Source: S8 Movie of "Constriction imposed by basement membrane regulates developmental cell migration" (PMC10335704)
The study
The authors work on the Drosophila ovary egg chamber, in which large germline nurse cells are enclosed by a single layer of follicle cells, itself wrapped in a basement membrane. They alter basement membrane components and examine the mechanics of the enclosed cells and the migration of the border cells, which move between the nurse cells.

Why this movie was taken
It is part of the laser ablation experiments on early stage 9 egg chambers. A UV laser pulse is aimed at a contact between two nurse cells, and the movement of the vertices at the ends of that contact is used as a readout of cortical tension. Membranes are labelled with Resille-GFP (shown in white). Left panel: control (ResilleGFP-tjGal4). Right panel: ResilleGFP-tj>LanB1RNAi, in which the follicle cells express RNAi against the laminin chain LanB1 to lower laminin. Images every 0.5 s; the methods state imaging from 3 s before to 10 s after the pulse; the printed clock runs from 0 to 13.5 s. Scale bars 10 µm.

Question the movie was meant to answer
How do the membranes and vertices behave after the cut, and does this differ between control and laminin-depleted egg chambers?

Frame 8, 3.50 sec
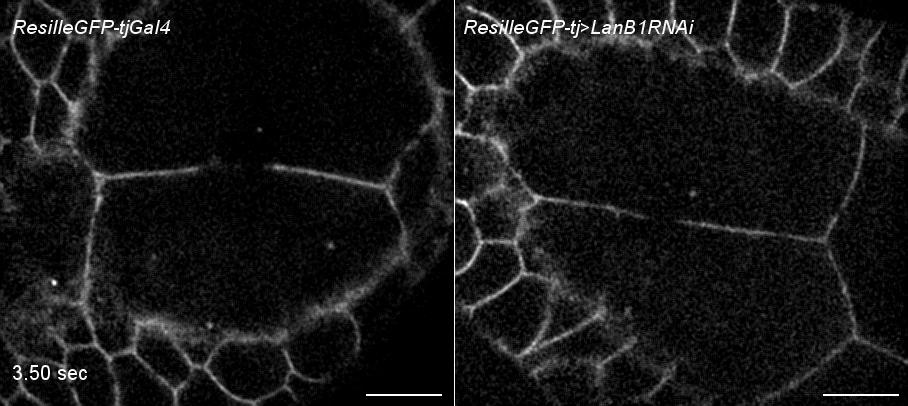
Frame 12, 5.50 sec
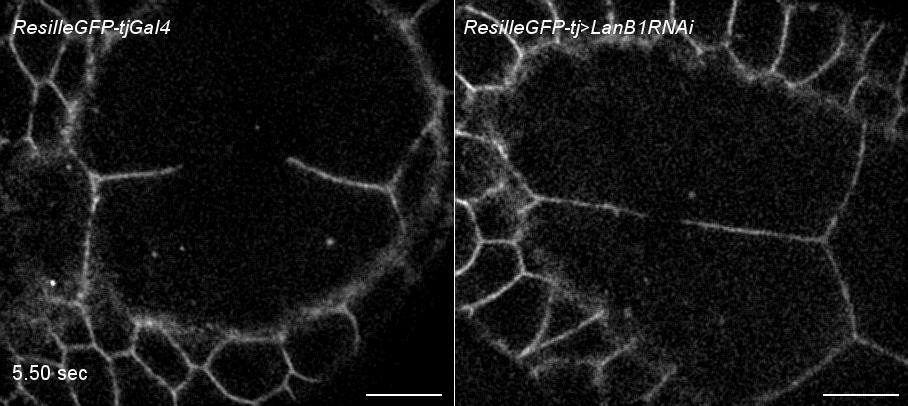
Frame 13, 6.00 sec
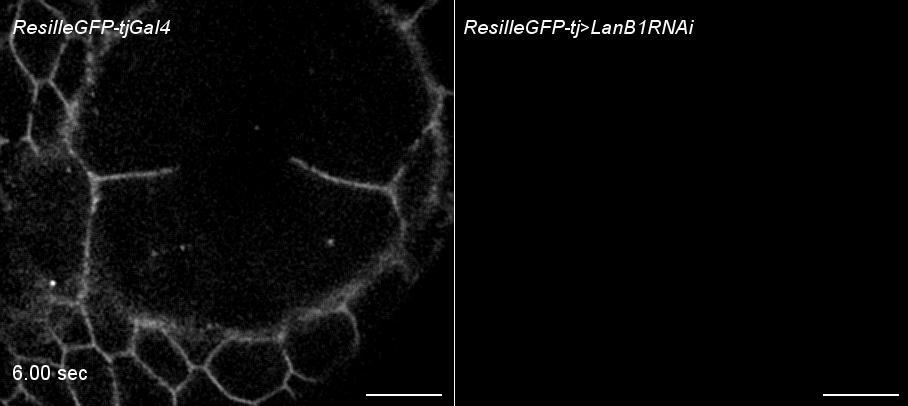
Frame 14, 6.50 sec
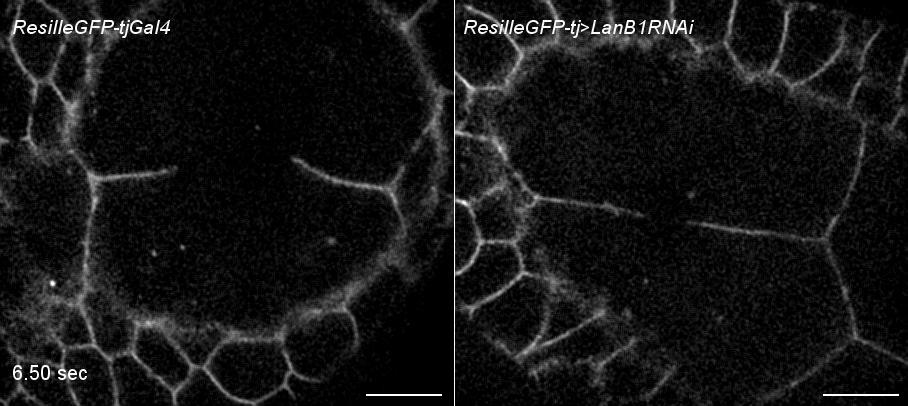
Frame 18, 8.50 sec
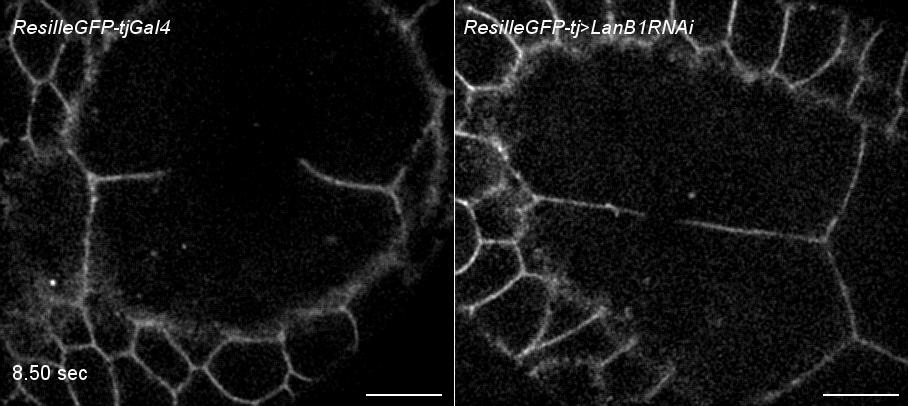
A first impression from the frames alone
A second fuzzy membrane border appears behind the recoiling control vertex, and the cell there narrows to a triangle. Seen: before the pulse, the space behind this vertex has only diffuse signal on its outer side. From about frames 8-10 a fuzzy, roughly straight border sharpens there. It meets the upper neighbouring contact in a Y whose stem is brighter than before, and this persists to the end. Inference: the recoiling vertex may push the adjacent cell against the follicle apical surface and tilt that surface into the plane. Alternatively, the whole local plane may shift. Either way the enclosure responds within about a second by changing shape, not only by moving outward. In-plane vertex distance would then miss part of the released motion. The notes do not describe this border.

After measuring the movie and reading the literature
Follicle border behind cut shifts, cause unresolved
In one control egg chamber, cutting a contact between two nurse cells was followed within about two seconds by an already present blurred border behind one end of the contact moving inward and brightening, most likely because slanted tissue slid through the single imaging plane, although this movie has no depth information to prove it.

No depth data exist for this movie, so the cause of what follows is untested; and it is one border in one control chamber.

After the pulse, the border behind the right vertex is real. Signal at its final position rises from 4-6 in frames 1-6 to 22 in the first post-pulse frame and about 47 late, and the neighbouring profile narrows from about 7-8 to 4-5 um. But the border is not new: a diffuse band already lies near the panel edge and moves inward while brightening. The profile narrows from both sides, with the wall coming towards the vertex rather than being pushed away.

The change is not confined to this place, and not uniform either. Of nine other band positions in the same chamber, four move inward (three adjacent, at lower right, and one at upper right), three hardly move until late, and two at the left move outward by 8-10 px. The left follicle layer as a whole shifts outward with its outlines preserved.

I favour, at about 65%, a slanted apical surface passing through the optical plane, by focus shift, three-dimensional deformation or both. It explains a pre-existing band that moves inward, broadens and brightens while steep bottom outlines stay put. Against a purely rigid shift: the vertices move in opposite directions, some bands do not move, and the left wall moves outward. Bright spots do not settle it. Five of seven fade here, but three of four also fade in the S7 control, whose bands stay still. A local push (15%) and in-plane deformation (15%) remain possible. Drive by stored tension or by the strong pulse itself is also untested.

The step is tied to the pulse (13.4 against a slope of 0.56 per frame), although frame 7 is slightly raised. The border is nearly complete by frames 10-12 while the vertex keeps moving.

In S7, 0 of 5 bands shift by more than 1.5 px, and in the RNAi panel 0 of 6 shift beyond noise, so the measure is not producing shifts by itself. These are weak controls: their vertices separate by about 7 and at most 1 px, against 23 px here. No genotype difference follows.

The source paper (Figs 4, 5, 6, S5; Methods and rebuttals by passage) plots only in-plane vertex motion; Fig 4B appears to show this chamber without comment. Nothing closer was found in searches.

What remains is a caution by inference: the imaged section may have changed in this strongly recoiling control, so its in-plane vertex distance may not be pure recoil. Size and direction of any bias are unknown. A fast z-stack and a cytoplasmic sham pulse would test it.

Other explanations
Shares below are of the whole. Within the 65%: rigid focus shift alone, about 25%: FOR, left wall and right walls both move towards image left, as a leaning chamber would show; AGAINST, opposite vertex motions, still bands, leftmost spot unchanged. Real 3-D deformation released by the cut or by the pulse, about 25%: FOR, pulse-locked, uneven, outward at left and inward at right, largest recoil of three; AGAINST, one chamber, no z data. Mixture, about 15%.
Local push of the vertex against the neighbour and wall (first reader), about 15%: FOR, onset with the pulse, nearest bands change most; AGAINST, wall moves towards the vertex, upper-right band changes too, border nearly finishes before the vertex does.
In-plane deformation of the enclosure without plane change, about 15%: FOR, left follicle layer translates outward about 8 px with its outlines preserved (ncc 0.89), i.e. the section lengthens there; AGAINST, bands broaden as well as move.
Gain or display, under 3%: positions change and the effect survives normalisation. Remainder: other. Heating or cavitation by the strong pulse (1,000 mJ, 20 ms stated) is an untested driver for several of these.

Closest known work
Nearest opened: PMC10335704 (source; same movie; in-plane recoil only). What is left over is a single description: the follicular band behind one vertex moves inward after the pulse. PMC7703951 (opened, passages): pressurised nurse cells bulge after collagenase, follicle modelled as shell; same enclosure mechanics, no recoil-linked wall shift in passages read. PMC10366990 (opened, passages): recoil protocol with z-stacks before and after and an excessive-power example; different tissue. Other hits read only as search openings.

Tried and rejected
Lateral drift of the whole field: regions shift differently. Gain/bleaching: effect persists after normalisation. Slow pre-pulse drift: slope 0.56 per frame against a step of 13.4, but frame 7 is already raised and one bright spot dimmed before the pulse. Change maps outside the cut: 6.8% of pixels beyond 5 SD here, 0.8% in S7, 0 in RNAi (black frame 13 replaced); this also counts ordinary recoil. Spots as a focus test: rejected as non-specific because S7 spots fade too. My first claim that walls move inward over much of the chamber: withdrawn after the 9-band count. Cross-correlation of band time courses: lower-right/lower-left ROIs r 0.79-0.96, upper right only 0.39-0.63.

